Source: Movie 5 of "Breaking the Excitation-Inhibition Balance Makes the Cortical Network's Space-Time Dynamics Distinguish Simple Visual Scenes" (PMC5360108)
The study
The authues image a voltage sensitive dye over four visual areas of anaesthetised, paralysed adult female ferrets shown simple visual scenes, and study the balance of excitation and inhibition across the cortex in space and time.

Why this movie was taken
It shows one animal's response to one scene, a small bright bar (1° × 2°) on grey that appears at the centre of the field of view at time 0 and moves up at 25.4°/s for 413 ms. The cortex was stained with RH1838 or RH1691 and recorded with a 464-channel photodiode array (the hexagon) at 1.6 kHz; trials were averaged. Colour is the time derivative of the dye signal (scale × 10⁻⁶): green, yellow, beige and red are significant increases (net excitation); blue to black are significant decreases (net inhibition); light blue is not significant. Magenta lines are cytoarchitectural borders between the labelled areas 17, 18, 19 and 21. The centre of view is mapped at the 17/18 and 19/21 borders. The printed clock is in ms, from -99.5 to 519.2. No spatial scale bar.

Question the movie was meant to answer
Does the balance of excitation and inhibition change after the bar appears, and if so where, when and in what pattern across the four areas?

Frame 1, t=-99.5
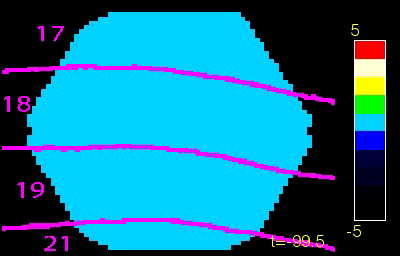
The exposed ferret cortex contains four neighbouring visual areas, 17, 18, 19 and 21, each holding a map of visual space. The maps meet so that the centre of view lies along the 17/18 border and again along the 19/21 border, and one small bar should therefore engage two separate sites. In carnivores, thalamic axons drive areas 17 and 18 directly. Pyramidal cells then pass glutamatergic excitation to upper layers, to neighbours through horizontal axons, and to other areas through feedforward and feedback axons, while local GABAergic interneurons are recruited and oppose it. The voltage-sensitive dye sits in these membranes and mainly reports population membrane potential in the upper layers, weighted toward dendrites. Its time derivative shows whether the population is depolarising, as net excitation would cause, or moving back down, as net inhibition or fading excitation would. The experiment asks where and when a moving bar tips that balance.

At 99.5 ms before the bar appears, no part of any area shows a significant change, so excitation and inhibition are balanced on average. This need not mean silence: ongoing activity under anaesthesia probably continues, but it is not locked to the stimulus and averages out across trials, and a steady potential gives no derivative.

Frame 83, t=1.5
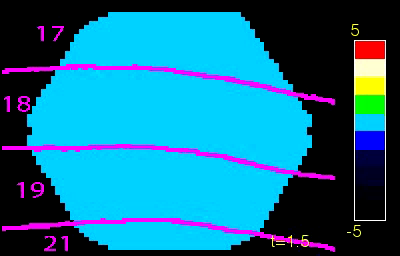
All four areas stay balanced through the 100 ms before the bar and at 1.5 ms after it appears, with no significant net excitation or inhibition anywhere. The animal is anaesthetised and sees only uniform grey, so nothing is timed to the stimulus yet, and this flat stretch shows that the significance threshold lets through little chance fluctuation. Changes that appear later can therefore be credited to the bar with more confidence.

The cortex cannot have responded by 1.5 ms. The bar's light has reached the retina, but photoreceptors signal through a slow G-protein cascade that closes cation channels, and bipolar cells, ganglion cells and thalamic relay neurons must then pass the signal on. In carnivores, this path usually takes some 30 to 50 ms to reach visual cortex, so the first change is probably still tens of milliseconds away.

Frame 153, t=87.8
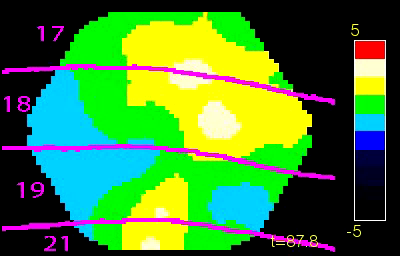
The bar has now tipped all four areas toward net excitation, and the population depolarises ever faster. Weak excitation starts by 28.6 ms at the area 17 side of the 17/18 border and, separately, within area 18; the two patches join by about 34 ms. Their near-simultaneous start suggests parallel thalamic input rather than spread from 17 to 18. The area 18 focus keeps its own fast-rising centre, so my expectation of just two sites was too simple.

By 58 ms excitation emerges on both sides of the 19/21 border, about 30 ms later, probably through feedforward axons from 17 and 18, though slower thalamic routes could contribute. By 65.6 ms a bridge across area 19 joins the regions.

Excitation now extends well beyond the initial foci, probably through horizontal and inter-areal axons, while the strongest sites stay near their origins. Recurrent excitation probably helps the rise. Interneurons are presumably active too, but net inhibition shows only as one small patch where the 19/21 border meets the edge of the imaged cortex, from 6.5 to about 21 ms. That is before the bar's signal should reach cortex, so it is probably ongoing activity or chance rather than a response. Parts of 18 and 19 remain balanced.

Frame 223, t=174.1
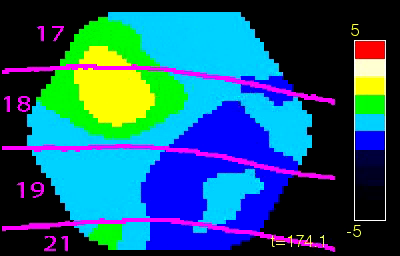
The bar's excitation first reinforces itself, then becomes a travelling focus as its wake tips into net inhibition. By 90.3 ms the fast-rising cores in 17 and 18 merge, and depolarisation is fastest from about 108 to 130 ms, in area 18 beside the 17/18 border, probably through recurrent and horizontal excitation added to thalamic drive.

The focus then contracts and moves along the 17/18 border, with a weaker partner shifting the same way along 19/21. This fits both maps tracking the upward-moving bar, as in earlier ferret recordings (PMC3691547), though spreading lateral excitation could contribute.

Behind it, the balance falls back toward zero, earliest in area 19 by 147 ms, where membranes are probably still depolarised but no longer climbing. Significant net inhibition appears by about 157 ms in 19 and 21, reaches 18 by about 162 ms, and by 174.1 ms covers about half of 21 and two fifths of 19, with a patch at 17/18. It does not start where excitation was strongest. Interneurons probably drive it, but departing input and adaptation would also lower the potential.

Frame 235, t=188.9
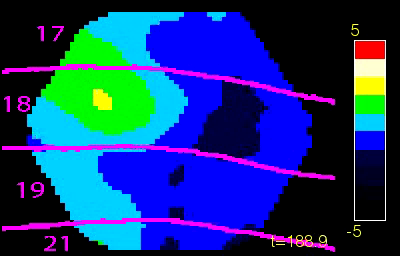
Net inhibition now takes over most of the imaged cortex while the bar is still moving, so stimulus offset cannot explain it. After 19 and 21, the balance tips across the rest of area 18 and into area 17, largely by 181 ms, and the balanced island in 19 disappears by 188.9 ms. This order roughly reverses the feedforward sequence, which would fit feedback axons from 19/21 recruiting interneurons in 18 and 17. The separate early patch at the 17/18 border argues against one simple wave, and local inhibition with different delays could give the same order.

The fall is steepest in area 18: it starts near the 18/19 border at 181.5 ms and grows to 17/18 within about 7 ms, with smaller spots in 19 and 21. GABAergic inhibition probably adds to the loss of thalamic and recurrent drive.

Ahead, the 17/18 focus still depolarises, but more slowly, and its partner in 21 has almost gone.

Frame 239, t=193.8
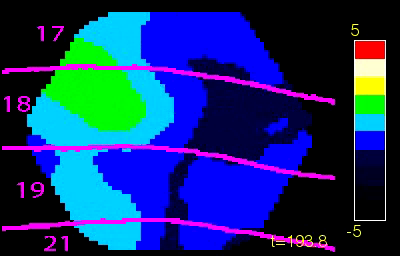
Area 18's population potential is now falling steeply across most of the width behind the bar's focus. Within 5 ms the steep zone grows mainly away from the focus, toward the edge of the imaged cortex, and crosses slightly into 17. In 19 and 21 the separate spots join in place into a narrow strip continuous with it. Position along these borders probably maps the bar's vertical path, so the strip may link matching, already-passed positions in the three maps. Inter-areal axons recruiting local interneurons would fit, but so would a shared, timed loss of drive.

The 17/18 focus loses its fastest-rising core by 191.4 ms and contracts slightly, and its partner in 21 is gone. Depolarisation ahead is slowing, not yet reversing.

A small patch of net inhibition at the 18/19 border also grows into 19, beyond the balanced zone on the side the focus is moving toward. Inhibition is therefore not confined to the wake, as I implied earlier; lateral or feedback inhibition could reach there.

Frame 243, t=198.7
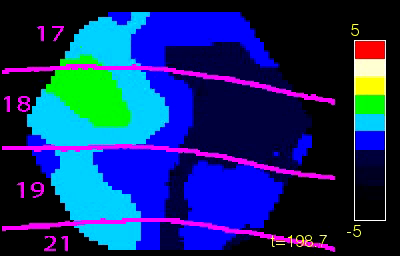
Steep net inhibition now recruits area 17. Over 5 ms its narrow foothold beside the 17/18 border becomes a broad zone, deeper into 17 and toward the focus, while the steep fall fills nearly all of area 18's wake. The bar moves only about 0.13° in this time, so its displacement alone cannot explain so wide a change, which probably reflects circuit dynamics set off earlier. The order, 18 before 17, fits feedback axons recruiting interneurons in 17, but a later loss of thalamic and recurrent drive there would look the same.

In 19 and 21 the steep strip widens only modestly and most of 19 keeps falling more slowly, so the strongest reversal stays in 18 and 17.

The 17/18 focus still depolarises but shrinks from its trailing side and retreats from area 17, without a clear advance, so its drive is probably being outweighed. Net inhibition also appears at area 17's imaged edge, within formerly balanced cortex.

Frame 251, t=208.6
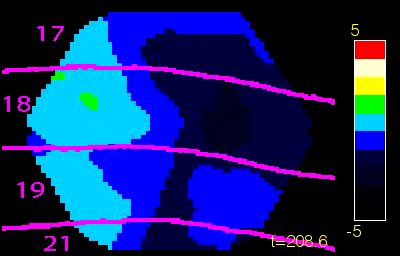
Area 18's population potential now falls still faster, while net excitation by the bar nearly ends. An even steeper core of net inhibition appears by 201.2 ms inside area 18's wake, on the 18/19 side, and by 208.6 ms reaches toward the 17/18 border. This repeats the path of the first steep fall, as feedback axons from 19/21 recruiting interneurons could produce, though collapsing recurrent excitation within 18 would also accelerate the decline. Steep inhibition also pushes deeper into 17 and, in 19 and 21, widens toward the focus side.

The leading focus leaves area 17, narrows and, mostly after 206 ms, drops to two small remnants in 18. It shrinks without advancing although the bar still moves, so inhibition or fading drive probably outweighs its input. Cells there may remain depolarised: balance means only that the potential has stopped rising significantly.

The patch ahead at the 18/19 border largely retreats from 19, so inhibition ahead of the focus looks weak and transient.

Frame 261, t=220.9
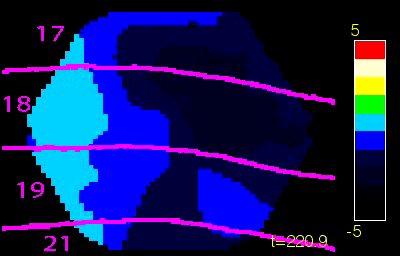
Net excitation by the bar has ended across the imaged cortex: the last two remnants in 18 are gone by 211.1 ms, although the bar moves until 413 ms. Where they stood is now balanced rather than falling, so those cells may still be depolarised. I attributed the focus's fading to inhibition or weakening drive, but the bar's representation may also have been leaving the imaged region.

Behind it, the population potential falls faster still. Between 211.1 and 216 ms the steepest core in 18 expands to reach the 17/18 border and gains a foothold in 17, which then grows. A separate spot near 18's imaged edge merges with it, so local acceleration contributes as well as spread. Area 17 again follows 18, fitting feedback-recruited interneurons or a delayed collapse of recurrent drive.

Net inhibition also advances into the balanced cortex, as the steep strip in 19 and 21 widens and squeezes the slower patch there. The bar moves only about 0.3° meanwhile, so this is probably mostly network dynamics.

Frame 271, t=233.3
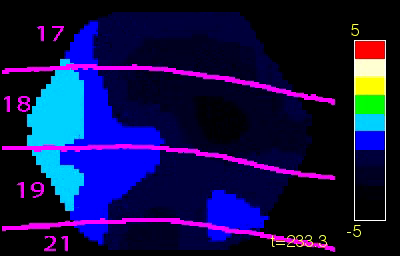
The fall in population potential is still accelerating, now around a new centre inside area 18. By 223.4 ms the steepest net inhibition yet appears mid-area, toward the 18/19 side, and by 233.3 ms it has grown several-fold while staying in place. Growth outward from an isolated core suggests local dynamics, such as interneurons outlasting a collapsing recurrent excitation. Area 18 also depolarised fastest earlier, so it probably has further to fall.

The next-steepest zone broadens in 17, while patches of similar steepness only now emerge in 21 and, by about 231 ms, in 19 beside the 19/21 border. Because these follow 18 and 17, they weaken my suggestion that feedback from 19/21 drives each acceleration, though feedback could still have started the decline.

Net inhibition also takes nearly all of the remaining balanced cortex in 17 and all of it in 21. In 19 a small spot beside the 18/19 border joins the main zone. Mainly area 18, with part of 19, keeps a balanced remnant.

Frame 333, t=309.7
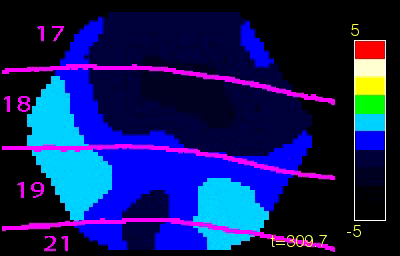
The population's net inhibition peaks and then eases, although the bar is still moving until 413 ms. Until about 260 ms the fall still deepens: area 18's steepest core elongates to the 17/18 border and edges into 17, and the balanced remnants in 18 and 19 shrink to near their smallest. The core holds until about 270 ms, breaks into small spots by 285 ms and is gone by 290 ms.

Areas 19 and 21 recover first. The slowly falling patch beside their border expands by 285 ms and begins to reach balance by 290 ms in 19, then by about 305 ms in 21, while the balanced zone at the opposite edge of 18 and 19 regrows. Areas 17 and 18 still fall substantially. Inhibition thus lifts roughly in the order it began, and area 18's longer fall fits its greater earlier depolarisation.

Membranes are probably nearing baseline or GABA's reversal potential, where driving force dwindles, while interneurons lose their own excitation. No net excitation returns, so this looks like settling, not a rebound.

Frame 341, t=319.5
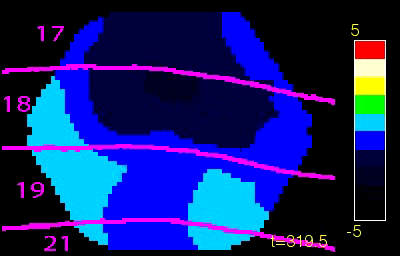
Net inhibition keeps easing in all four areas, most completely in 19 and 21. The steeper patch across their border shrinks to two remnants by 314.6 ms and is gone by 319.5 ms, leaving a strip of slow decline between two widening balanced zones. The wake-side zone had already crossed from 19 into 21, and now the focus-side one does too.

Areas 17 and 18 lag, as before, and their recovery is lopsided. The fall slows from the imaged edge on the wake side, and by 319.5 ms the slowed zones of 17 and 18 meet across their border, while the opposite side hardly changes. Cells at that wake-side edge probably received mainly lateral excitation, so they had less depolarisation to lose, although inhibition decaying earlier there would look alike.

Area 18's steepest remaining zone contracts to a spot beside the 17/18 border, near where depolarisation was fastest at 117.4 ms. This supports the idea that the most excited population takes longest to settle. Balance returns without renewed excitation, though the bar is still moving.

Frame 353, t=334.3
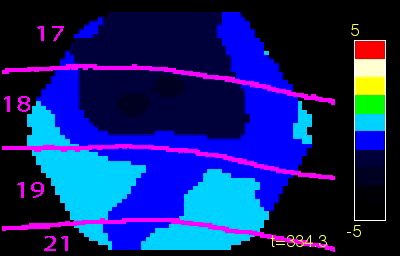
Areas 17 and 18 now shift their net inhibition rather than simply letting it fade. On the wake side the fall keeps slowing: area 18's steeper zone retreats from the imaged edge, and a patch there reaches balance from about 327 ms. On the opposite side, toward which the focus travelled, steeper decline advances in both 17 and 18, and slow decline retakes part of 18's balanced remnant beside the 17/18 border. Within 18, the steepest spot at that border shrinks while a second appears by about 322 ms on the focus side and grows. My reading of uniform easing was therefore too simple.

Populations the focus reached later probably depolarised later and now repolarise later, though lateral inhibition spreading along the maps would look similar.

Areas 19 and 21 keep settling without this renewed decline: their balanced zones widen, mainly across 21 and inward in 19, and the falling strip between them narrows. Still no net excitation returns.

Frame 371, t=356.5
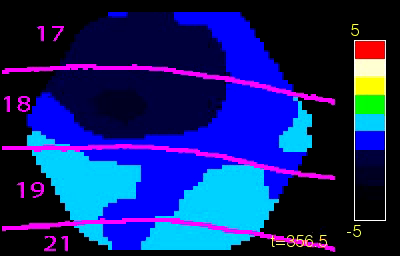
Areas 17 and 18 continue to hand their net inhibition over to the populations the focus reached later, even though the bar is still moving. On that side the steeper decline spreads to the imaged edge in both areas. Slow decline also retakes most of area 18's balanced remnant, where the focus last stood. This supports the guess that those cells had stayed depolarised and are only now repolarising, although lateral inhibition arriving late would look similar.

Within 18, the spot beside the 17/18 border disappears by 349.1 ms while the focus-side spot grows and outlasts it. This contradicts my suggestion that the most excited population settles last; when a site was excited may matter more. One centre fades as another grows, so this resembles staggered local timing more than a single travelling wave.

On the wake side, the decline eases in 17 and 18, and balance spreads in 18 and toward the 18/19 border in 19. The focus-side part of 19 and area 21 barely change.

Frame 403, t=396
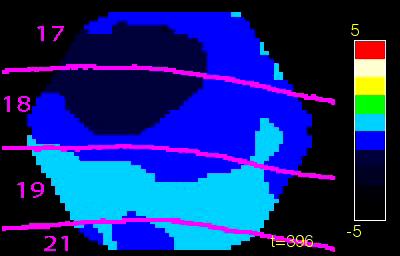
Net inhibition is now easing in areas 17 and 18 on both sides of their shared border, so the handover to later-excited populations is finishing. Area 18's last steep spot, on the focus side, shrinks from about 369 ms and is gone by 388.6 ms. The surrounding steeper zone draws back from the wake side and from area 17's imaged edge, but still spans both areas. Probably these membranes are approaching baseline while interneurons lose their own excitatory drive.

Area 19 reaches balance across its middle: its two balanced zones join between 368.8 and 376.2 ms, splitting the falling strip into a band beside area 18 and a patch mainly in 21. Area 21, however, regains slow decline on either side of that patch, so its settling is less steady than I described; weak inter-areal inhibition or threshold-level fluctuation could explain this. Area 18's wake-side edge similarly slips back into decline.

The bar is still moving, so its offset cannot cause these changes, and no net excitation returns.

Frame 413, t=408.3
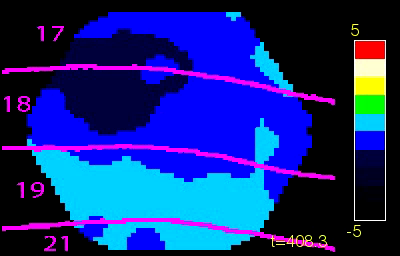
Net inhibition in areas 17 and 18 now eases from inside as well as from its margins. The steeper decline retreats mainly from the wake side, and by 405.8 ms a pocket of slower decline opens within it, straddling the 17/18 border, and grows by 408.3 ms. An opening inside the zone suggests local settling, not just a receding front. Its appearance in both areas at once, where their maps meet, fits shared input or strong reciprocal connections. Cells there were excited strongly and early, so they have probably finished repolarising sooner, though recovering excitatory drive would also slow the fall.

Area 17 gains balance at its wake-side edge. The falling patch in 21 shrinks, but another near the focus-side edge of the 19/21 border vanishes at 398.4 ms and returns by 403.4 ms. The renewed decline I described in 21 is therefore probably threshold-level fluctuation.

The bar is still moving, so none of this is an offset response, and no net excitation returns.

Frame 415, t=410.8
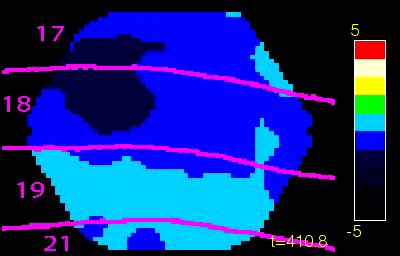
Populations on both sides of the 17/18 border keep leaving the steeper state of net inhibition, and what remains is now concentrated on the side the focus reached later. In 2.5 ms the thin rim around the slower pocket gives way in both areas, so the pocket merges with the slowly declining cortex of the wake side. Only a short spur of steeper fall persists in 17, while the zone's focus-side and 18/19-facing edges hardly move.

The rim was probably already close to the boundary between two steps of the scale, so a slight, shared easing could shift a broad region at once without any fast-travelling signal. I read the pocket as settling from inside; it now looks more like an uneven part of the wake-side retreat, still centred on the 17/18 border. Waning interneuron drive and membranes nearing baseline would both fit.

Areas 19 and 21 are essentially unchanged. The bar is still moving, and no net excitation returns.

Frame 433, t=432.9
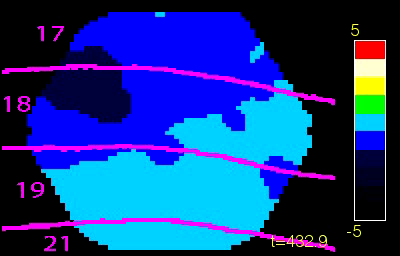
The wake side of area 18 now reaches balance, so net inhibition is withdrawing toward the populations the focus reached later. The balanced patch there briefly separates from area 19's balanced cortex near 416 ms, then expands quickly from about 418 to 425 ms, reaching the imaged edge and rejoining area 19 by 423 ms before extending inward along the 18/19 border. Broad regions probably cross the significance threshold together as repolarisation finishes and interneuron drive wanes, so this need not be a spreading signal.

The steeper decline contracts, mostly in area 17, leaving its core in 18 on the focus side, where it extends slightly toward the imaged edge. Recovery is uneven: area 17's wake-side balance shrinks to a remnant and slow decline edges into 19 on the focus side, while area 21 becomes fully balanced.

The bar stops at 413 ms, but 432.9 ms is probably too early for an offset response: in ferret 17 and 18, stimulus offset lowered the dye derivative after 28–33 ms (PMC2441438). This easing more likely continues the earlier settling, and no net excitation returns.

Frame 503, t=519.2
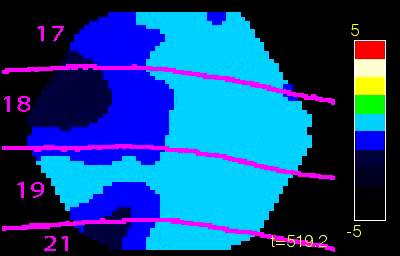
Areas 19 and 21 undergo a second episode of net inhibition just after they had reached balance. It begins in 19, on the focus side, by 447.7 ms, straddles the 19/21 border by 450 ms, steepens from about 470 ms, is broadest near 492 ms and recedes by 519.2 ms. My view that these areas had finished settling was therefore premature.

The episode starts about 35 ms after the bar stops, close to the 28–33 ms at which offset lowered the dye derivative in ferret 17 and 18 (PMC2441438), so it could be an offset effect, though timing alone cannot prove it. No significant excitation precedes it, suggesting recruited interneurons or withdrawal of drive that had kept membranes depolarised. The steep zone in 18 also regrows, from about 455 to 492 ms, reaching the focus-side edge, then contracts but persists at 519.2 ms. Because its regrowth follows the start in 19, feedforward axons from 18 recruiting inhibition seem less likely than a shared cause.

On the wake side, recovery falters, then balance spreads after 492 ms across nearly all of that half. By 519.2 ms inhibition is confined mainly to the later-excited side, and no net excitatory response to offset has appeared.

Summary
Four mapped visual areas pass excitation through thalamic, horizontal and inter-areal axons, while local interneurons oppose it. The dye's derivative shows whether each population's potential is rising or falling. Before the bar, all areas were balanced. Net excitation began at 28.6 ms in area 17 beside the 17/18 border and separately in 18, reached the 19/21 border by 58 ms, and was fastest in 18 from about 108 to 130 ms. The focus then shifted along the 17/18 border, with a weaker partner along 19/21, probably following the bar's mapped path.

Significant net inhibition appeared in 19 and 21 by about 157 ms, then took over 18 and 17. Excitation ended by 211.1 ms. The potential fell fastest in 18, from about 223 to 285 ms. Areas 19 and 21 settled first, while inhibition in 17 and 18 shifted toward the later-excited side. A second inhibitory episode crossed 19/21 from 447.7 ms and ended by about 561 ms. Area 18's focus-side edge settled last, by about 590 ms, and apart from small late patches in 17 and 18 the cortex stayed balanced to the last frame at 672 ms.

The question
Yes. The balance tips to net excitation, then to longer net inhibition, then back to balance. Excitation arises at the mapped centre-of-view borders and within 18, and spreads across all four areas. Inhibition starts mainly in 19/21 and engages 18, then 17, behind the excited focus, which 193.8 ms shows coexisting with it. By 233.3 ms inhibition dominates all four areas; by 396 and 519.2 ms balance returns unevenly.

For this animal and scene, the movie answers where, when and in what pattern clearly, but the mechanism only partly. A falling potential can reflect GABAergic inhibition, fading excitation or both, and "balanced" cells may remain depolarised.

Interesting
First, excitation reached 17/18 before 19/21, but inhibition broadly reversed that order. The study's downward-bar movie on the same imaged map repeats this: at 149.5 ms inhibition covers 28% of 19 and 41% of 21, but 10% of 18 and 6% of 17. Feedback recruiting interneurons could explain it, but a wave travelling back from 19/21 in earlier ferret work was read as excitation (PMC3691547), and later accelerations here did not start in 19/21. Silencing 19/21 should delay inhibition in 18 and 17 if feedback drives it.

Second, 19/21 entered renewed inhibition about 35 ms after the bar stopped, without prior net excitation. This is near the known offset latency in ferret 17/18 (PMC2441438). The downward-bar movie instead shows weak net excitation in 19/21 at this time, begun before 413 ms, so offset alone does not dictate the sign. I am fairly sure of the episode but not its cause; varying bar duration would show whether it follows offset.

Third, populations the focus reached later also repolarised later, suggesting that local excitation history times recovery. The downward bar supports a dependence on direction: its last steep inhibition retreats to the opposite side. Lateral inhibition could look similar, and intracellular conductance recordings could separate GABAergic inhibition from lost excitation.

